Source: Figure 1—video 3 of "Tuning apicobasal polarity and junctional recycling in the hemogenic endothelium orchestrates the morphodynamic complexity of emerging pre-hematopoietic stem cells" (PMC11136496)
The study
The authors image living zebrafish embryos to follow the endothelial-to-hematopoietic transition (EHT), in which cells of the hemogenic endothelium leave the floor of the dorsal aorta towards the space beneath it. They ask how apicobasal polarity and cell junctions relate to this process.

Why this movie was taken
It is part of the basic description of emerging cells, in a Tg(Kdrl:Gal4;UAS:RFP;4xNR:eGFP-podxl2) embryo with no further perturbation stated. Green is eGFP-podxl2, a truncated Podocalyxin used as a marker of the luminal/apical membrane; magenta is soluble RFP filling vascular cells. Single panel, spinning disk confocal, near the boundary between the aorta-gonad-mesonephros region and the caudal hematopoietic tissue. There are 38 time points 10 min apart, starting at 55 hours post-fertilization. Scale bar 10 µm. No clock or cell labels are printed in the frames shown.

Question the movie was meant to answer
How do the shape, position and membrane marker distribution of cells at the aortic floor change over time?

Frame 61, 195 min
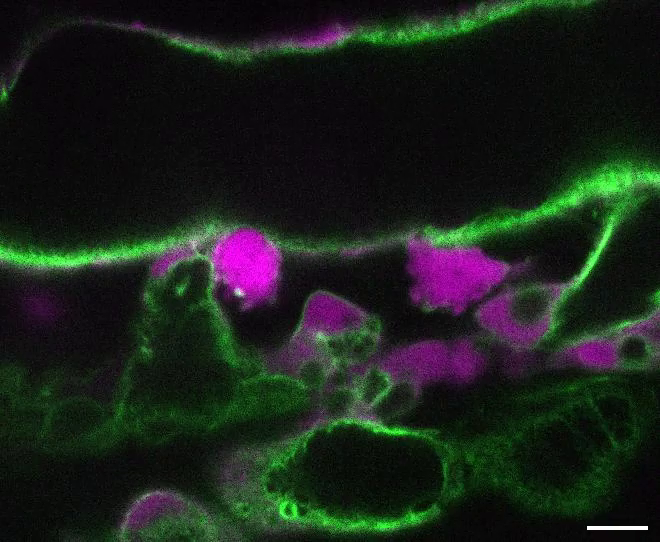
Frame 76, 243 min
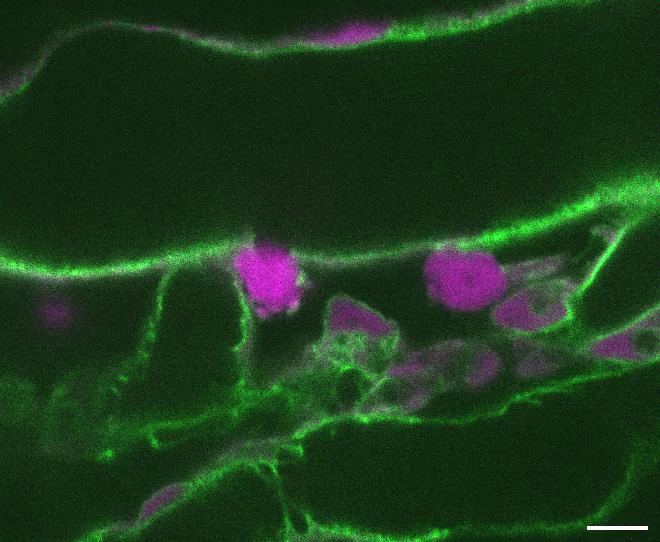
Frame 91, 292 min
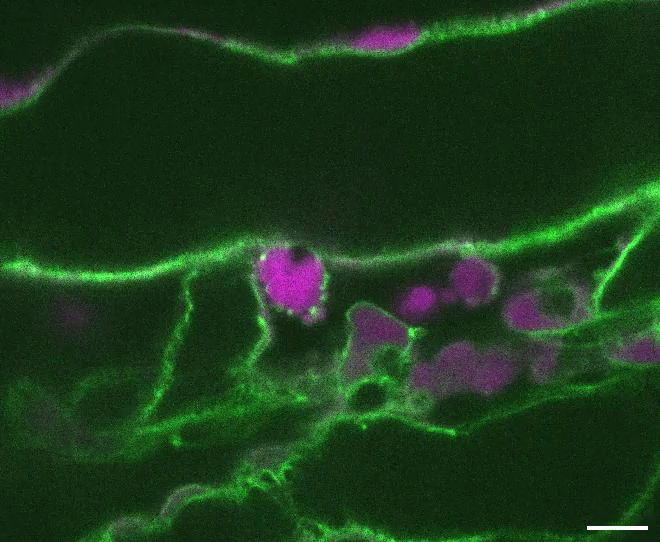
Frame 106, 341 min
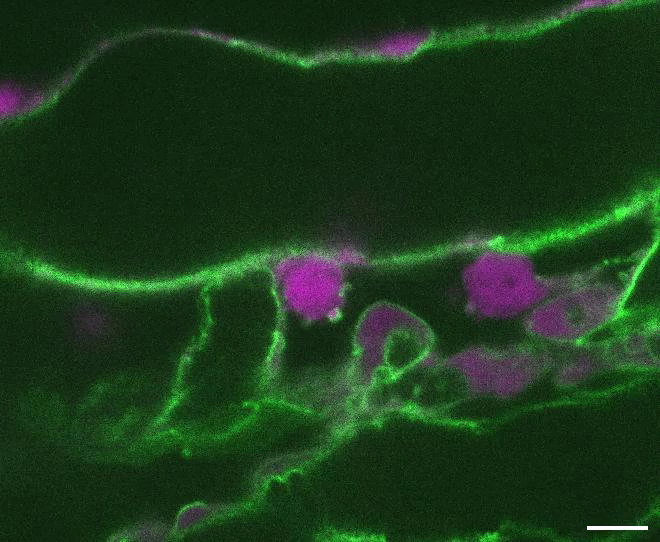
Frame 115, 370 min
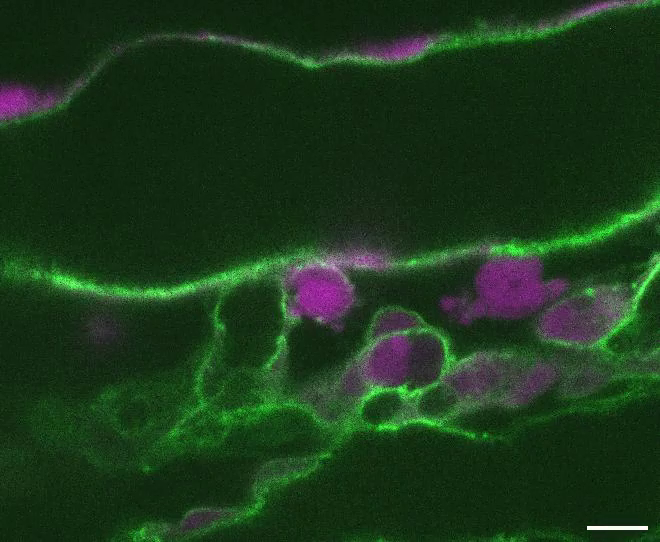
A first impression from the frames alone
The lumen-facing surface inverts into a cup, is roofed over and leaves a transient enclosed hollow without a podxl2 rim. Frames show the top, already poor in podxl2, becoming concave by about 263 min and notched at 292 min. A small RFP-free hollow follows under a continuous floor from about 305 to 338 min and is gone at 341 min. A convex dome simply sinking would not need this stage. Inference: the neighbours may close over the inverted surface and trap a droplet of aortic lumen, or the cell may take up its former luminal membrane in bulk. The missing podxl2 rim argues against a retained apical vacuole of the kind lined by this marker in the nearby plexus. The right cell shows no comparable hollow in this plane, so two cells in one floor may exit by different geometries.

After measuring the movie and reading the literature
A departing blood-forming cell briefly leaves a pocket
In one of two future blood cells filmed leaving the floor of a zebrafish aorta, the blood-facing top caved in late, a thin layer appeared across the dent, and a dark hollow 2–3 micrometres wide stayed beneath it, shrank and was gone from this optical slice about 50 minutes later.

What cannot be tested comes first. The movie is one optical plane, 10 minutes apart, without a fluid tracer or junction marker, so nothing here shows that the pocket is sealed, what it holds, or who makes its roof. The sequence was seen in 1 of 2 emerging cells.

Two podxl2-poor cells leave the aortic floor. The authors present them as the round type that never bends and is covered by crawling neighbours. Their figure stops at 210 min; this event comes later.

The observation holds. For about four hours the left cell mostly bulges as a dome. Detectable podxl2 then fades from its top, unevenly: the unlabelled stretch is 0-0.2 um to frame 61, 1-2 um at 64-70 and about 5 um at 76. The top flattens and by frame 82 is concave and open to the lumen in this plane, reaching 3 um deep at 94. Between 88 and 91 the 4.3 um gap closes: a thin layer with podxl2 and dim RFP crosses the dent, which is still nearly as dark as lumen (0.10-0.11). The hollow then halves in area and is gone at 106. No earlier hollow was seen. The display changes at frame 76, but the sequence continues well beyond it.

The interpretation is partly supported. Since the dent is open before it is covered, a pocket between floor and cell is the most direct reading (about 0.55). Against it, RFP in the hollow rises to about 0.3 and RFP above it to 0.46-0.66, which uptake into the cell, or a groove slipping out of plane, would also give. The missing podxl2 rim does not choose between them, because the surface had already lost podxl2.

The contrast between cells needs rewording. The right cell is also indented, frames 34-61, and scores low RFP there too (down to 0.38-0.49 at 49-58 and 70-73); but its dent is filled by the neighbour's bright edge, beside a shrinking knob. That fits the published crawling model. One example of each is not evidence for two modes.

Cupping, cavity formation and floor sealing are known for classic cup-shaped cells (PMC6105311). What remains as new is one late cup and hollow in a podxl2-poor cell, at odds with 'never bend'. Most of the source's Discussion was unreadable. I score it as a new case of a known kind, worth checking in the authors' z-stacks.

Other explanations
1. The cell takes the dent inside (lips fuse, or bulk uptake), about 0.20. For: RFP surrounds the hollow at 97-103, 0.46-0.66 above it. Against: that RFP may be blur or the covering cell. The missing podxl2 rim does not decide: the surface had lost podxl2 before folding, so either fate gives an unlabelled rim. The first reader over-read this.
2. Open groove or tilted cell still joined to the aorta out of plane, about 0.15. For: single plane, drift, hollow RFP rising as partial overlap would give. Against: the 4.3 um green gap closes in one step and stays closed for 9 time points. Untested without z.
3. An unlabelled object or neighbour edge pressing in, about 0.07. For: the right cell is dented by its neighbour. Against: the left dent has lumen-level green and RFP.
4. Pre-existing RFP-excluding organelle, about 0.02: none seen before the dent.
5. Noise or display change, about 0.01: ordered over eight time points.

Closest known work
Nearest: PMC6105311 (Lancino 2018, opened, passages): cup-shaped EHT cells, luminal invagination giving an intracellular cavity, filopodia sealing the floor; no inward bending without blood flow, and ovoid no-flow cells do not invaginate. Same kind of cup-and-seal. What is left as new: it comes late, in one cell that had been an ovoid, podxl2-poor dome.
PMC11136496 (source, opened): same movie; covering of pol- cells by neighbours and pol+ vacuole regression; says pol- cells never bend; no pocket found in the readable part.
PMC8085226 (opened, passages): buckling model, cup-like versus ovoid extrusion; no pocket in those passages.
Sato et al. 2023 (avian vacuoles): not opened, known from the source's citation.

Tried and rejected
Rejected: noise, repeated frames, display change as cause; organelle present beforehand. Connected-component area of the hollow failed (it joined the background), so the local below-0.6 area of a check was used; at 103 it may include other dark pixels and is not used. Hull measures after 103 are contaminated by side notches and the bright floor patch at right. Right-cell frame 91 is poorly in plane and discarded. The vacuole-rim comparison is biased by its green threshold and carries no weight. Eight searches gave no paper with such a pocket.

